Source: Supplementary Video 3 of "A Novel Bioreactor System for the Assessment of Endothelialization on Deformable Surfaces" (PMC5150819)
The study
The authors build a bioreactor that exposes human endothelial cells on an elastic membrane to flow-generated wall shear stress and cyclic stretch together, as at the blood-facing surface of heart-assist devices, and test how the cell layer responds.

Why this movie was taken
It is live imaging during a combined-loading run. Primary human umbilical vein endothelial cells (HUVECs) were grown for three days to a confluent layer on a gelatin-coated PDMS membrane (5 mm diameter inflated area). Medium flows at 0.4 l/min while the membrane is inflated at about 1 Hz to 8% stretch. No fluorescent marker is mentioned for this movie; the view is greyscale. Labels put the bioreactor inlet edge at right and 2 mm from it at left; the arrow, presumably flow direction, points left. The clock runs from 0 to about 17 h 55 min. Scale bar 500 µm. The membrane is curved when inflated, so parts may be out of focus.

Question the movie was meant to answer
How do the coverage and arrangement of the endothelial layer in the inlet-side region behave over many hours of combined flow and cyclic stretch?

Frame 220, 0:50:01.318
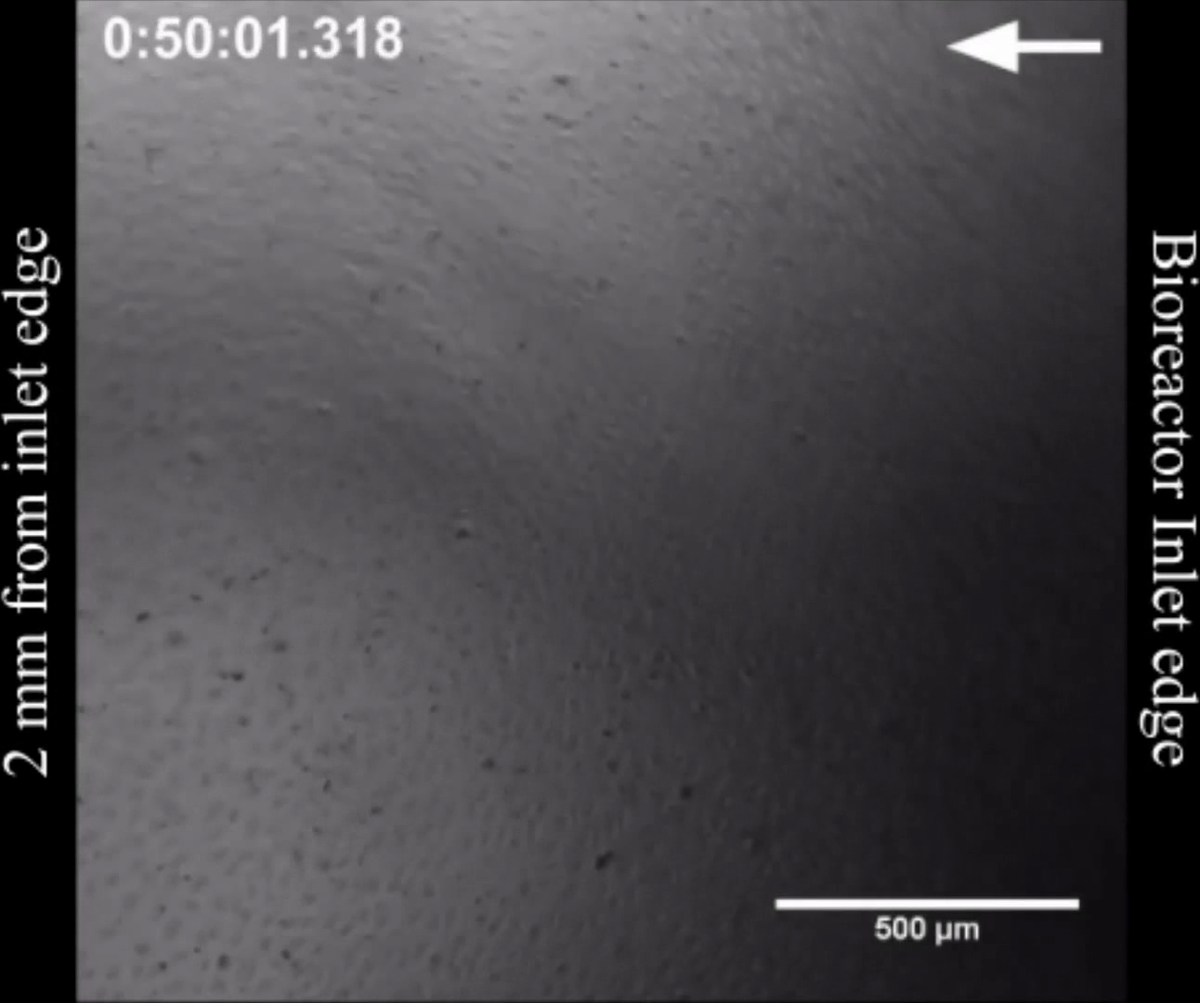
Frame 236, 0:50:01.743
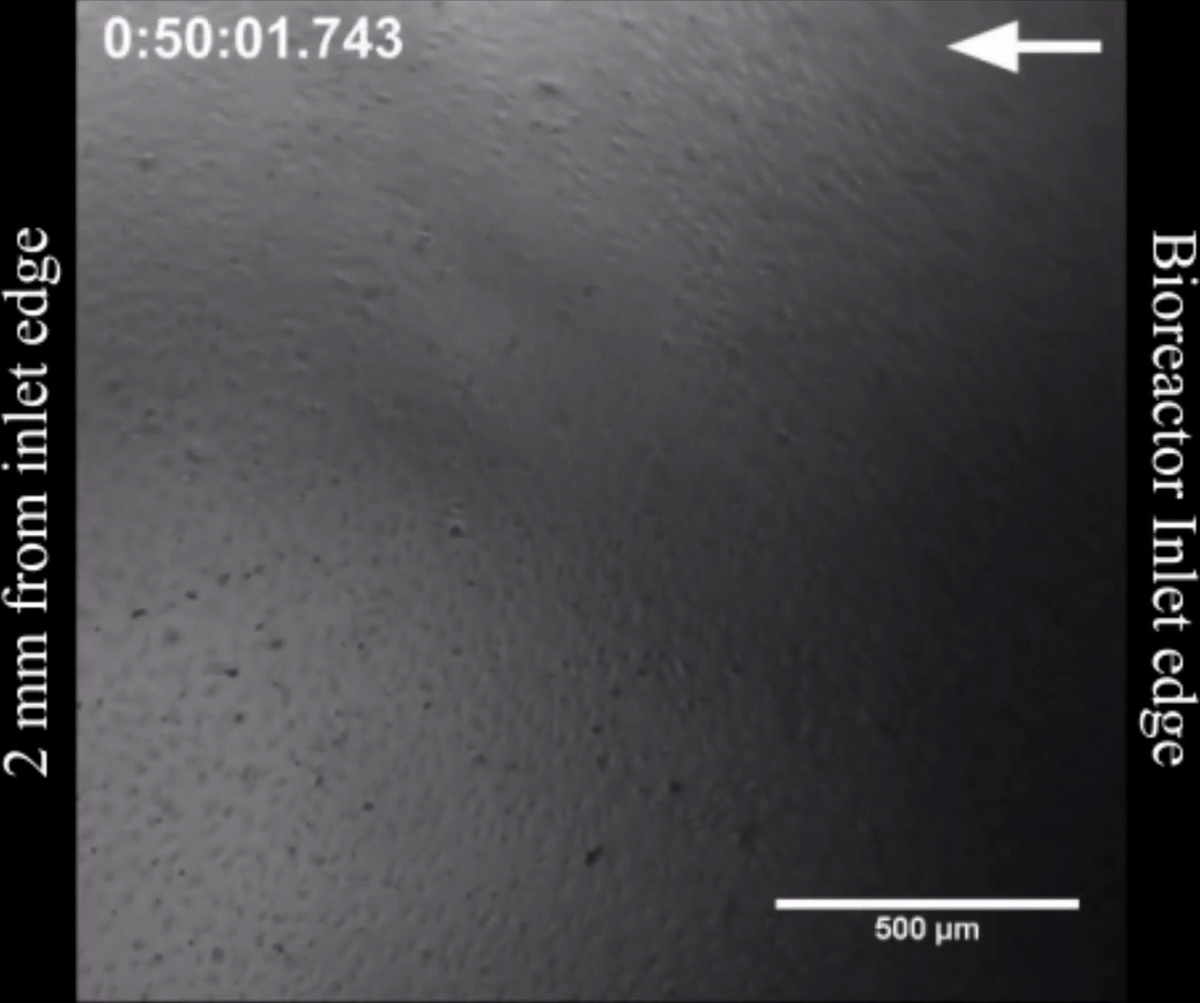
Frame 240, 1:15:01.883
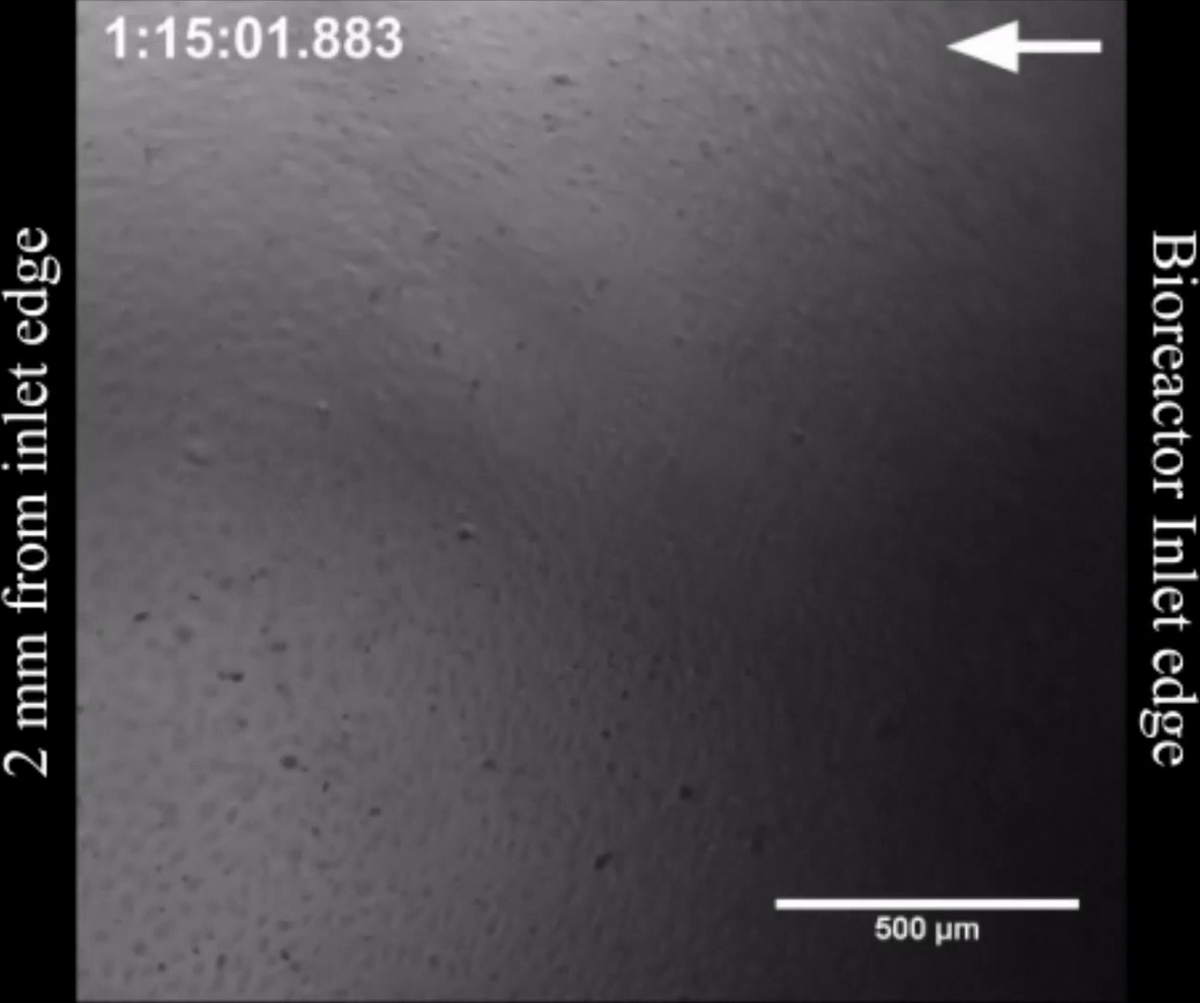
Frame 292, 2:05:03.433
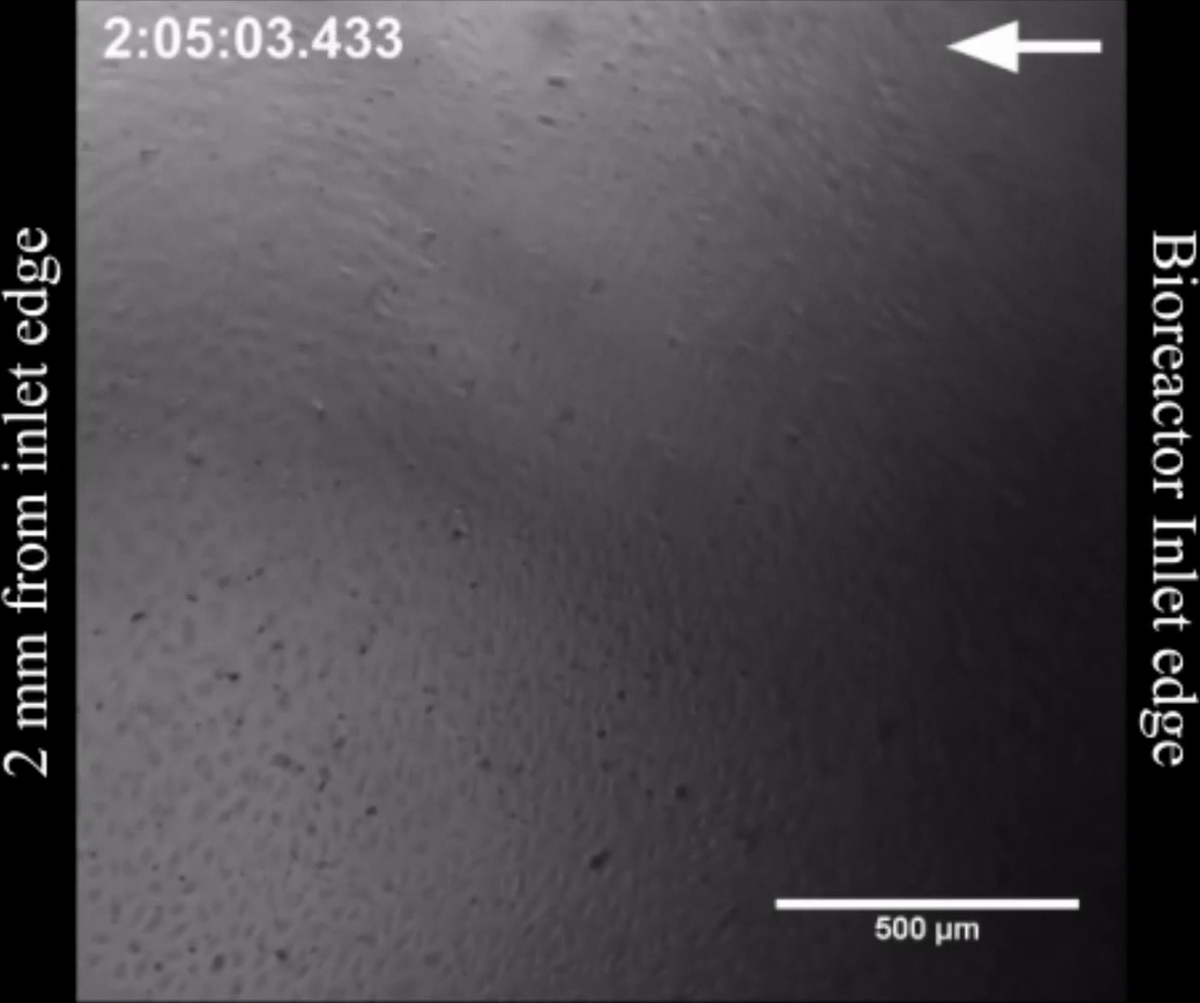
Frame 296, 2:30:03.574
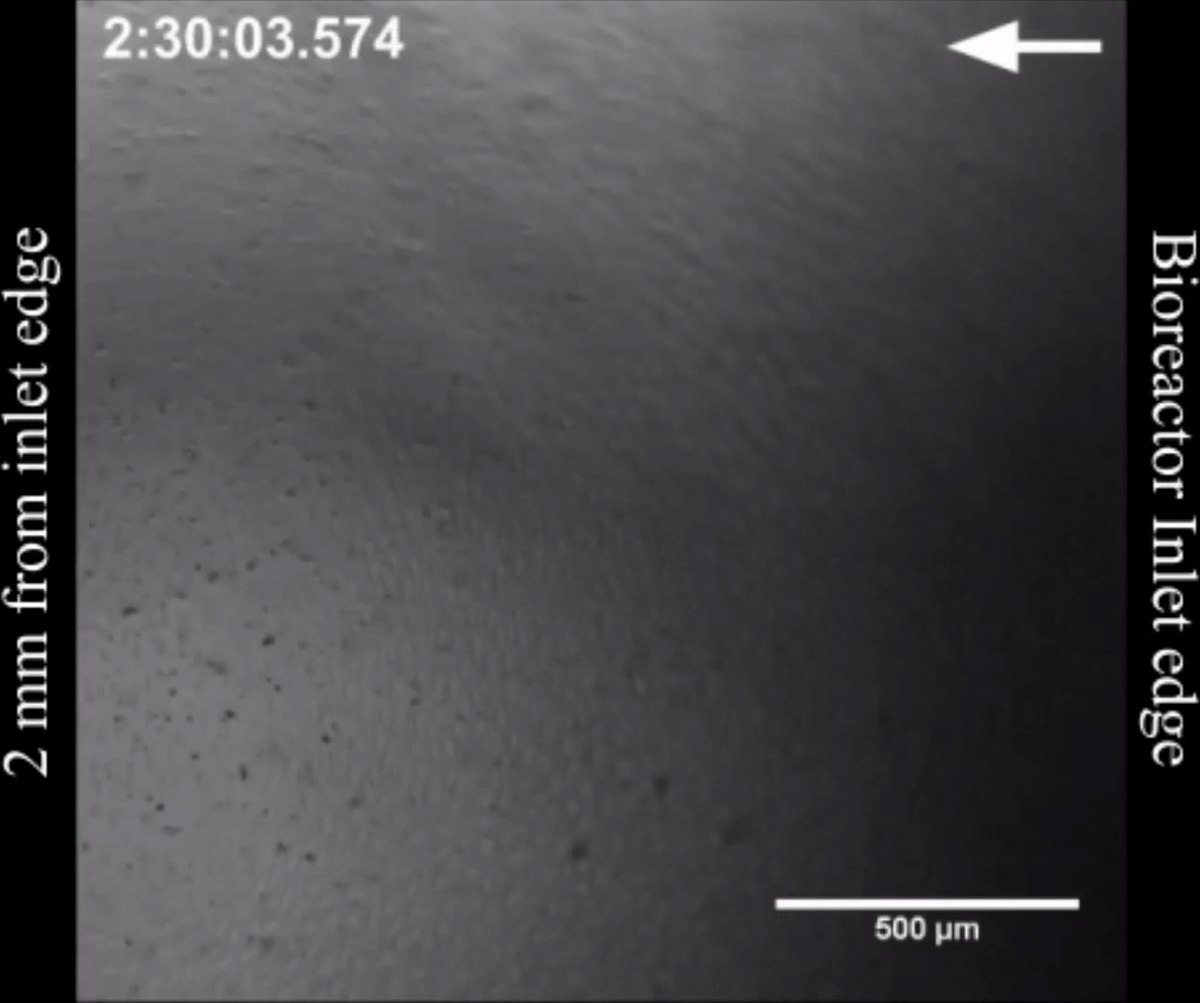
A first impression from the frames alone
Cells in an intact, loaded sheet turn across the presumed flow within about three hours. Seen: from 0:50 to 3:45 the ovals change from mixed oblique directions to mostly crosswise. The notes put the elongated ones within 30 degrees of crosswise at about a third when first clear, two thirds by 2:05 and three quarters by 3:45. The ovals also lengthen, and the order then lasts to 17:55. Compact specks among them neither turn nor stretch, so blur alone is a poor explanation. Established: moderate steady shear usually aligns endothelium along flow, while very high shear or cyclic stretch along the flow can give crosswise cells. Inference: the cells remodel adhesions and junctions while loaded, without detectable collective crawling. The movie cannot tell which load drives the turn.

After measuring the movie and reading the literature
Vessel-lining cells turn crosswise within four hours
In an intact sheet of human vessel-lining cells under flow and rhythmic stretch, cells in the downstream part of one filmed region turn from mixed slants to mostly crosswise to the presumed flow over about four hours, while cells nearer the inlet already lie mostly crosswise when first seen clearly.

The flow-only, stretch-only and unloaded tests do not exist among these movies, so what follows describes a turn, not its cause.

A confluent human endothelial layer on a pulsing membrane under 0.4 l/min flow does turn crosswise in this movie, but only part of it visibly does so. In the downstream half of the lower field the crosswise share of elongated ovals goes from 0.31 (about 25 ovals) at 25 min and 0.27 at 50 min to 0.76 (about 28) at 225 min, and the ovals lengthen. The inlet-side half is already two-thirds crosswise at 25 min and shows no net early turn: 69 of 138 linked ovals moved crosswise. The first reader's numbers fit the downstream half, and the view is clear from 0:25.

Is it an image effect? Equalising sharpness keeps the change, and frames within a burst do not bridge it. The specks the reader relied on are not neutral. A chance-controlled link test is stronger: 280 of 482 ovals matched to the next burst, against 12% by chance, and matched ovals differ in angle far less than chance pairs. Among 77 elongated links, 48 turned crosswise, by 4.1 degrees per 25 min on average [1.2, 7.3], with no net turn later (60 of 129, then 122 of 235). Many cells therefore turn in place, yet 202 ovals were unlinked and patch identity is gone by 100 min, so exchange may contribute.

In one other movie (0.6 l/min) a weak turn appears by 150 min and fades as cells are lost.

The endpoint is in the source paper: Fig. 7E, Fig. 8 and a high-resolution region I image show crosswise cells at 18 h, attributed to 4-6 Pa shear. I found no time course there. The nearest study I opened, PMC9165505, follows confluent endothelium turning perpendicular at 8 Pa without stretch over 8 h. A crosswise turn within hours is thus a known kind; new is its time course under combined loading.

The driver is open. Shear suffices elsewhere, and the 0.2 l/min membrane is less ordered by eye. But strain is uneven away from the apex, actin runs circumferentially at 18 h, and a crosswise patch exists even at 0.2 l/min. At 50 min only the two inlet-side bins of five are clearly crosswise; by 225 min all five are. That could reflect strain, spreading or order present before loading, in one movie with slanted light and 8-26 ovals per bin. Adhesion and junction remodelling is inferred, not seen.

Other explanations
(1) Focus, slanted light or curvature: about 10% for the left half (sharpness matching and linked ovals speak against, non-neutral specks speak for); a serious concern for the right half and the blurred 0 h burst.
(2) Stretch phase or tilt: <5%; within-burst ranges do not overlap, and 8% strain cannot turn an oblique oval crosswise (inference).
(3) Cell exchange or crawling as a contributor: about 20%; 202 of 482 unlinked, identity lost by 100 min; the paper describes migration in Video 4.
(4) Shear alone: about 25%; does not readily explain the early order on the inlet side, since the caption puts peak shear about 2 mm from the inlet edge, but inlet-side order may predate loading.
(5) Stretch alone: about 20%; strain alone turns HUVECs perpendicular to the largest strain in PMC4941569; the less ordered 0.2 l/min membrane speaks against.
(6) Inlet-side cells already crosswise before loading: not excluded; 0 h inlet-most bin c2 0.51 [0.26, 0.72], n 26, blurred.
(7) Order spreading between neighbours: untested.

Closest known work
PMC9165505 (opened), nearest: a confluent endothelial monolayer turns perpendicular at steady 8 Pa, orientation followed over 8 h, 'faster remodeling' than at 1.4 Pa, forces peaking at 2-6 h. Same: crosswise turn of a sheet within hours. Differs: no stretch, uniform shear.
PMC7005002 (opened at passages): lymphatic endothelium perpendicular at a constriction by 24 h, E-selectin dependent; live images. Differs: cell type, shear gradient, no stretch.
PMC4941569 (opened at passages): HUVECs perpendicular to maximum strain with strain alone at 24 h; 0.55 Pa makes them follow flow. Differs: low shear, endpoints.
PMC5150819 (source, opened): same endpoint at 18 h.
Left as new: only the time course under combined flow and stretch, and the possible inlet-first order.

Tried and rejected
Structure-tensor orientation: gave crosswise bias even in the blurred 0 h burst, so not used. Specks as neutral control: not neutral. Upper field: oblique texture that would fit circumferential order, but shaded and low contrast. Clean inlet-to-downstream front: weakened on re-test; the 25 min inlet bins are already ordered, bins later fluctuate (second inlet bin 0.84 at 50 min, 0.44 at 225 min), and no speed is claimed. An earlier draft gave the bin distance as 550 um; from the scale bar it is about 0.7 mm. A check returned nothing; a check is its lighter version.

